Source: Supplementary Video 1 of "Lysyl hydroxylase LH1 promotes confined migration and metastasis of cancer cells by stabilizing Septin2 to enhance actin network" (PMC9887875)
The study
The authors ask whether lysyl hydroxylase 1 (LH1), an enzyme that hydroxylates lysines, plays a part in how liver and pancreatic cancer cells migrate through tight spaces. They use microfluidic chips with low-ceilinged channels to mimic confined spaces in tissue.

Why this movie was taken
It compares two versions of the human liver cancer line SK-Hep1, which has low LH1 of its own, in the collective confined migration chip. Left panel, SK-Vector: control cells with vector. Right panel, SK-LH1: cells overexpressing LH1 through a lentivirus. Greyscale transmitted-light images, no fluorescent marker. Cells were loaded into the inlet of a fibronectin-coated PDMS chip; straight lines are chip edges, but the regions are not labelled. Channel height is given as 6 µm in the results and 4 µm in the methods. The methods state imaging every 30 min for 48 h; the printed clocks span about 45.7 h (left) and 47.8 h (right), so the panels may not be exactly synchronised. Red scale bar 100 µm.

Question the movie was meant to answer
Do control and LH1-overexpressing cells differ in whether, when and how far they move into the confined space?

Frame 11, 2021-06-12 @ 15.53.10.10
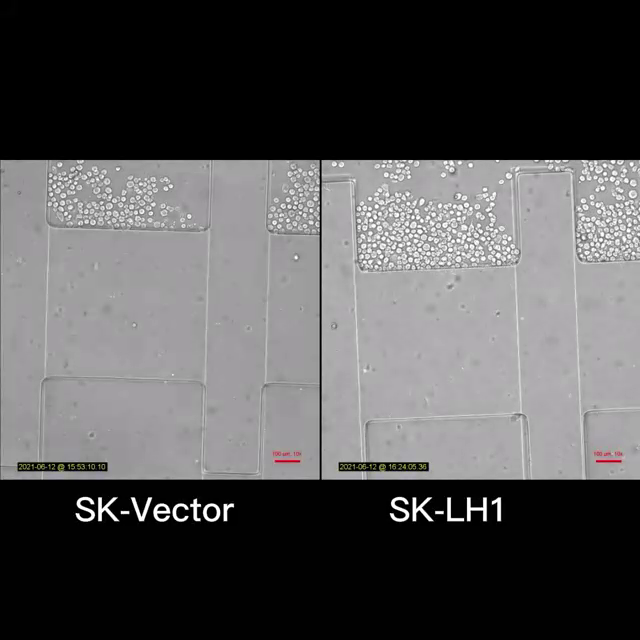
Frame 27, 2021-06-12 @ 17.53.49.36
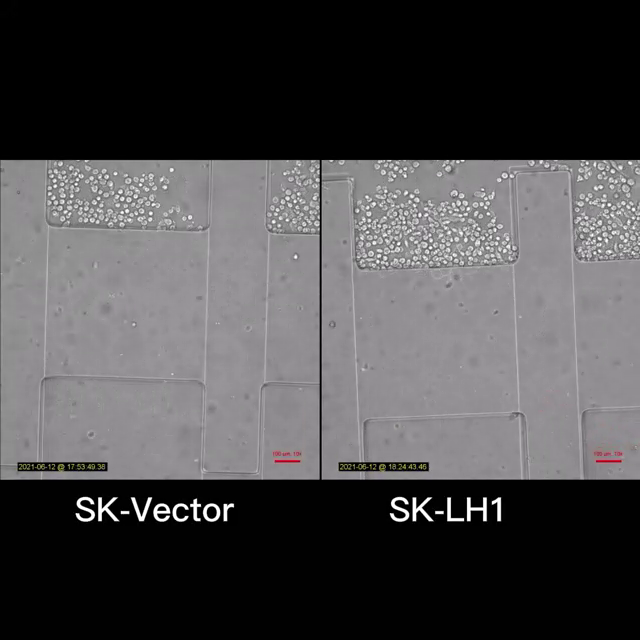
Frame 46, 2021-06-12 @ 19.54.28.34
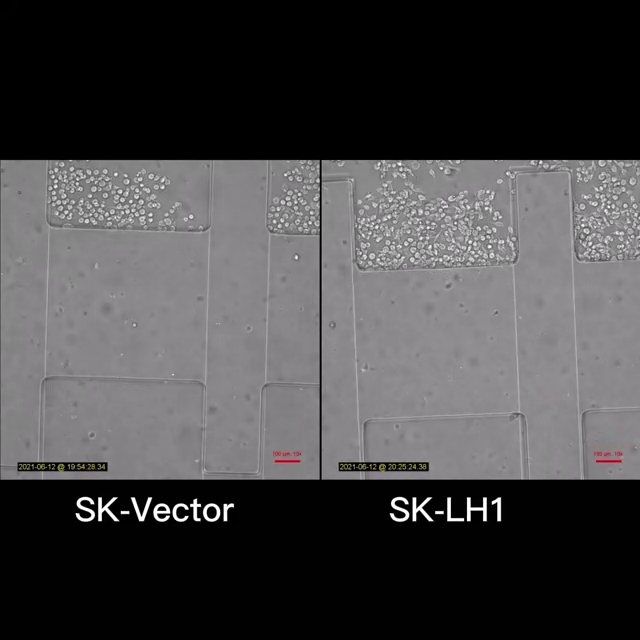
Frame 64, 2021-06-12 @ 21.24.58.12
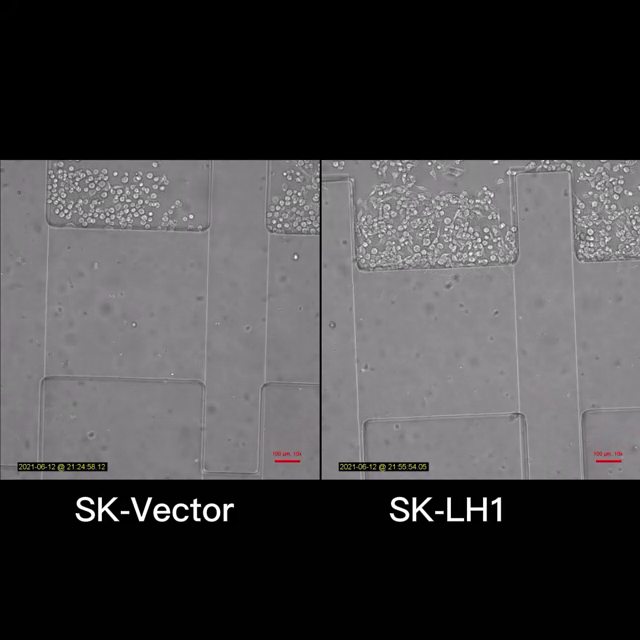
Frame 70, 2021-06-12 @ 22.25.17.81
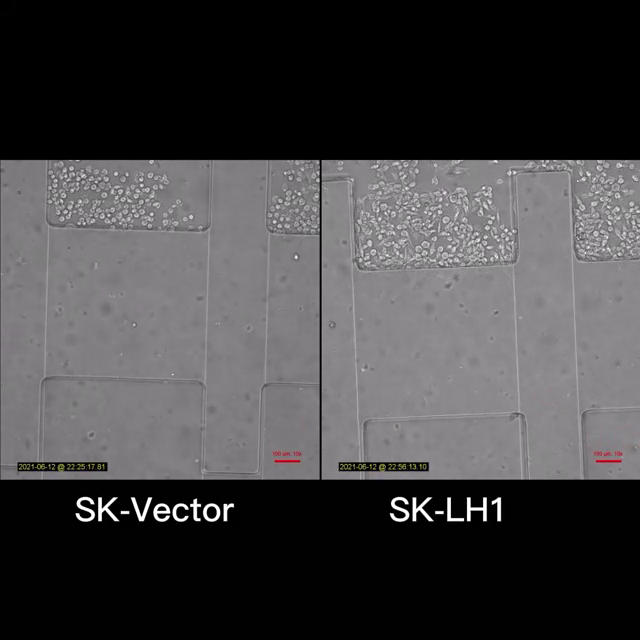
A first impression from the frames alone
SK-LH1 cells spread and polarise hours before controls while both are still unconfined. Frames: from about 18:00 on 12 June, more and more SK-LH1 inlet cells become angular or spindle-shaped. SK-Vector cells stay mostly round and bright-edged until around midnight, and the controls have not yet changed focus. Inference: part of the later difference may come from adhesion, spreading or general motility rather than squeezing. Known: LH1 acts on collagen lysines, so a route through secreted matrix is conceivable but not shown. The SK-LH1 pack is denser, so it has less free floor, and crowding explains its earlier spreading poorly. Unequal loading time, recovery or coating could explain it.

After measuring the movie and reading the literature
LH1-overexpressing cells elongate earlier than controls in inlet
In one movie with one chip per line, liver cancer cells carrying extra LH1 change from round to spindle-shaped and start rearranging some hours before control cells while still in the open inlet, so this movie cannot credit their deeper entry into the tight space to squeezing alone, and it cannot show that LH1 causes the early start.

What cannot be tested comes first. There is one movie and one chip per line, with unknown loading times, so nothing here can show that LH1 causes earlier spreading. What can be tested is whether these two populations differ while still in the open inlet.

They do. Cells landing on a sticky floor flatten, elongate and then crawl. Between 2.5 and 9.6 h by each panel's own clock, LH1 cells had the higher median aspect ratio in 15 of 15 exposures in the main inlet and 15 of 15 in the side inlet; other segmentation settings gave 13 to 15 of 15. In the main inlet at 6.5 h, 62 of 96 LH1 cells and 14 of 47 controls were elongated. Matching local density in that inlet kept the difference. Separately, matched image tiles changed more over 30 minutes in LH1 (similarity 0.43-0.47) than in controls (0.75-0.76), a difference gone by about 10 h.

Several measurements pull the other way. Side-inlet exposures are not significant one by one (17 of 37 against 5 of 12 at 6.5 h), and sparse side-inlet cells do not differ. The loosest setting loses significance at 6.5 h, and the default already separates the panels at the first frame, probably by merging crowded cells. LH1 onset is stable at 2.5-4.5 h, but control onset runs from 5 h to not reached, so the lag is anywhere from about 2.5 to over 8 h. The control refocuses after frame 117, and thin loops past its step are visible in the next exposure, so some control spreading was hidden. LH1 outlines pass their step by 2.5 h.

The first reader's caution is therefore fair: entry in this movie mixes spreading and motility with squeezing. The cause stays open. The paper's SK-Hep1 plots disagree at 12 h: controls lead in Fig. 2E, LH1 leads in Figs 4J and 5A, and in 4J truncated LH1 enters as early as full length. A chip or preparation difference is my first choice. A late start is not enough to explain control depth: even with 9 h allowed, LH1 is deeper, though its inlet is also denser.

The paper does not describe inlet spreading in what I could read; supplementary pictures would not open. Its wound assay starts 8 h after seeding, so it cannot settle the matter. The nearest work links PLOD2 to collagen adhesion and a lysyl hydroxylase inhibitor to neutrophil spreading on fibronectin. The deciding test is open-fibronectin spreading from time zero, with matched loading, replicate chips, independent pools and catalytically dead LH1.

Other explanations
1. LH1 speeds adhesion or spreading through SEPT2 and actin (about 0.20). For: more F-actin and actin recovery in unconfined LH1 cells (Fig. 3E-J), LH1 ahead at 12 h in Fig. 4J and 5A. Against: Fig. 2E runs the other way; truncations enter early in Fig. 4J; wound healing unchanged. The wound assay starts 8 h after seeding, when cells have 'completely adhered', so it does not test spreading. Untested here.
2. LH1 via secreted matrix or integrins (about 0.05). For: PLOD1-deficient fibroblasts show altered fibronectin and loss of alpha5beta1. Against: pre-coated floor, hours-scale onset, no LH1-collagen binding found by the authors. Untested.
3. Loading-time offset (part of the preparation explanation, about 0.10 as main cause). Imaging starts 44 s apart. The lag may be as short as 2.5 h at the loosest setting, so I can no longer call an offset unlikely on size alone; for the longer estimates the LH1 cells would have to sit round for many hours first.
4. Crowding or total cell number (about 0.05). Denser LH1 neighbourhoods in the main inlet are less elongated (r about -0.3 early) and the density match keeps the difference, but the side inlet shows no such relation (r -0.11 to 0.12) and its sparse cells do not differ. Conditioned medium is untested.
5. Focus or segmentation artefact for the whole effect (about 0.10). Focus hides thin control parts, and merging inflates elongation in dense packs. Against: same-focus order holds at strict settings and image similarity agrees.

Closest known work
Nearest: PMC5427545 (opened at passages): PLOD2 knockdown lowers 2-h adhesion to collagen, p-FAK and focal adhesions in cervical cancer cells. Same direction; different isoform, loss of function, collagen.
PMC7999338 (opened at passages): minoxidil, a lysyl hydroxylase inhibitor, at least halves spread area of neutrophils on fibronectin. Same substrate; drug not specific, 20 min, neutrophils.
PMC9887875 (source, opened): LH1-SEPT2-actin and confined migration; no spreading kinetics.
PMC13332317 (opened at passages): PLOD1 overexpression raises p-FAK and invasion in SCC-25; no spreading assay in those passages.
PMC5979373 (opened at passages): PLOD1-deficient fibroblasts, marked unpublished, lose alpha5beta1.
PMC7906902 (opened at passages): PLOD1 in glioblastoma; nothing on spreading in those passages.
PMC10119145 and PMC5308674, opened at passages: other septin or SEPT2/7 work on motility and adhesion or morphology.
Left as new: only a single-chip timing difference under LH1 overexpression on fibronectin. No paper found reporting it; the search covered titles and abstracts of open papers only.

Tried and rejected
Bright-area fraction: confounded by falling lamp level and focus. Whole-image correlation: right-panel drift, replaced by block matching. Confined-zone kymograph and temporal texture: disturbed by right-panel focus jumps and blind to control cells visible by eye at frames 193-203, so not used for entry times or depth. Shape measure after frame 117: control focus changes, not comparable. A single lag of 7-9 h, which I stated first: rejected, because onset depends on segmentation setting. Claim that the side inlet confirms the effect cell by cell: rejected. General control delay across experiments: not consistent (Fig. 2E against Figs 4J, 5A). Late start as the whole reason for shallower control entry: not sufficient in this movie.

